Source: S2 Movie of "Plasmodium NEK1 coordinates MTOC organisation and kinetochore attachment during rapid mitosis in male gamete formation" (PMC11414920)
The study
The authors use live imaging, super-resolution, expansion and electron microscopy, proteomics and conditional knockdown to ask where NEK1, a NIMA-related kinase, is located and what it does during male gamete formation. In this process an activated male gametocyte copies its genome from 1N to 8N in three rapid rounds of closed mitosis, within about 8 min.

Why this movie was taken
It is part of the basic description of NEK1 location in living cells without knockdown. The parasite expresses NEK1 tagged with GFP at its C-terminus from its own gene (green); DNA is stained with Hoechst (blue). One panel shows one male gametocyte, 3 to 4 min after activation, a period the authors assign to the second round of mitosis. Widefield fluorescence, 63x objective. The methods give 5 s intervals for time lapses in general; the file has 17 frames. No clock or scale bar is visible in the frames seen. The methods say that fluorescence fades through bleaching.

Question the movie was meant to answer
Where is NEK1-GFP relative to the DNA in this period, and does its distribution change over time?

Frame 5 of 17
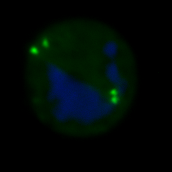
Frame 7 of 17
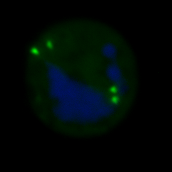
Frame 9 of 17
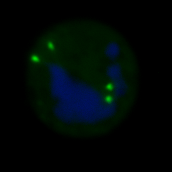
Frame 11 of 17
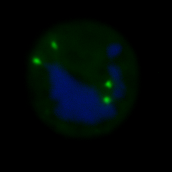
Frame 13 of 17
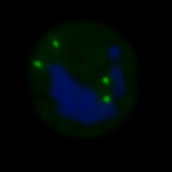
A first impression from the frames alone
The two putative spindles move toward each other while each one lengthens. Seen: by eye from the contact sheets, the distance between the two pair midpoints rises slightly up to about frame 5, then falls steadily by roughly a quarter to the last frame. The inner marginal pole and the free DNA-side pole approach each other by about a third, while both sister spacings keep growing. The notes describe each pair widening but not this convergence. Inference: spindles pushing apart inside one envelope would not need to approach. Convergence could mean that the envelope rounds up, that the round-one separation relaxes, that forces bring the spindles side by side, or that the nucleus tilts in depth. If real, the eight later poles would be placed by whole-spindle repositioning as well as by elongation.

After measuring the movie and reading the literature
Dividing pole pairs draw closer in malaria cell
In one malaria male gametocyte in its second rapid division, the two pairs of division poles come about 29% closer in the flat image while each pair widens, but one plane of one cell cannot show whether they truly approach or slide around the nucleus in depth.

What cannot be settled comes first. Whether the pole pairs truly approach needs depth and an envelope marker in several second-round cells. This movie is one plane of one cell, and none of the 5 other movies opened shows a second round.

A male gametocyte of Plasmodium berghei builds several spindles inside one nucleus that never opens. Here two pairs of NEK1 foci, taken as the poles of two second-round spindles, lie at opposite ends of the DNA. The first reader saw the pairs approach while each widened.

In projection this is confirmed (1 of 1 cell). Midpoint distance rises from 83.2 to 89.0 px by frame 5, then falls in 12 of 12 steps to 63.4 px, a 29% loss; sister spacings grow from 13.2 to 34.6 and from 7.4 to 25.1 px. Two tracking methods agree to 0.11 px. The approach is unequal: the DNA-side pair supplies 18 px, the marginal pair 8 px, the latter mostly by swinging one pole. "Two spindles move toward each other" is only partly apt.

Drift and rigid motion do not explain it well. DNA and lower cytoplasm shift by only a few pixels while poles move 8-26 px, the DNA lengthens along the pair axis, and no single 3D rotation fits all four poles. Upper-cytoplasm registration failed.

Depth is the serious objection. On a cell-sized sphere, the 3D distance falls 27% if both pairs lie on one face, but only 5% if they lie on opposite faces. Similar focus widths in the two pairs favour the first, without calibration.

My inference is that poles slide along the nuclear surface towards a four-cornered layout. Three of three static later panels show two long spindles flanking the DNA. Against a general convergence, two of those three lie about as far apart as this cell at its widest. Passive relaxation may contribute: in S3, first-round poles return by 21%, though those foci blur. Force and mechanism are untested.

The paper says the foci move to opposing sides of the nucleus. Fig 2C shows this cell, with the approach visible but unmentioned; Figs 3, S1, S2 and S3 do not plot it. Earlier work already says basal bodies are moved around the envelope at each division. What is left is a modest measurement in one cell, which the authors' more than 30 second-round time lapses could check.

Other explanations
1. Change of depth with little true approach, poles sliding over opposite faces: the sphere model allows it (3D fall only about 5%). Against: it needs the pairs roughly 70 px (about 3.7 um) apart in depth at frame 17, yet mean focus widths are alike (sigma 2.37 and 2.30; range 2.1-2.7), while visibly blurred foci in S1 and S3 reach 3.9-4.8. There is no focus calibration, and bleaching may add to the S1/S3 widths. Not excluded; this shares the sliding mechanism and decides only the true distance.

2. Relaxation of the round-one stretch: for, S3 poles return 21% in 4 frames with DNA length 65.8 to 62.7 px, 1 of 1. Against, S3 foci blur to sigma about 4.2, so tilt may contribute, and in S2 the midpoints still separate while sisters are splitting. About 0.2.

3. Rigid nuclear tilt or cell rolling: DNA lengthens along the axis; registration and the rigid-rotation fit oppose it. Adverse note: a 24-30 degree rotation with opposite faces does cut the residuals of the two largest movers to 8-9 and 14 px. Upper-cytoplasm registration failed (NCC 0.54-0.60) and the right-edge window gave 5.6 px in x. About 0.1 as sole cause.

4. Sag of straight spindles in a round envelope: predicts 83.7 px at frame 17 against 63.4 seen, about 5 of 25.6 px. Contributor only.

5. Envelope rounding up: DNA major axis rises 71.9 to 76.6, peak 80.0; envelope unseen. About 0.05.

6. Active force drawing spindles together: untested; the joint step 7-8 is one event. About 0.08.

7. Tracking, drift, bleaching or splice artefact: below 0.02.

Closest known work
PMC8789139 (opened, passages) is nearest: basal bodies stay attached to intranuclear bodies and "are moved around the nuclear envelope at each division", citing a review, with two spindles in mitosis II. Same: poles relocate around the envelope. Left as new: a live, frame-by-frame measure in one cell that the projected distance between two sister pole pairs rises, then falls 29% while both pairs widen.
PMC7340582 (opened, passages): live NDC80-GFP time lapses; no inter-spindle distance found in the passages read.
PMC10499817 (opened, passages): ARK2/EB1 live spindle bridges; no inter-spindle distance found.
PMC12092005 (opened, passages): SUN1-GFP time lapse at 3-4 min, a possible envelope label for this test; its video was not seen.
PMC10199041 (opened, passages): EB1 and spindle-kinetochore attachment; nothing on spacing found.
PMC6696982, PMC9098390 (not opened): basal body work.

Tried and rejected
Rolling and tilt: DNA, satellite and cytoplasm registration, DNA extent, rigid-rotation fit. Upper-cytoplasm windows correlated too poorly to use and the faint lower-left dot could not be followed. Chord sag explains about a fifth of the fall. Focus width used S1 and S3 as positive cases. Sphere model: could not settle true distance, -27% or -5% depending on the faces occupied. Skipped frame at 7-8 rejected by normal sister growth. First texture script failed and was replaced. Searches for converging spindles in shared nuclei found no match.

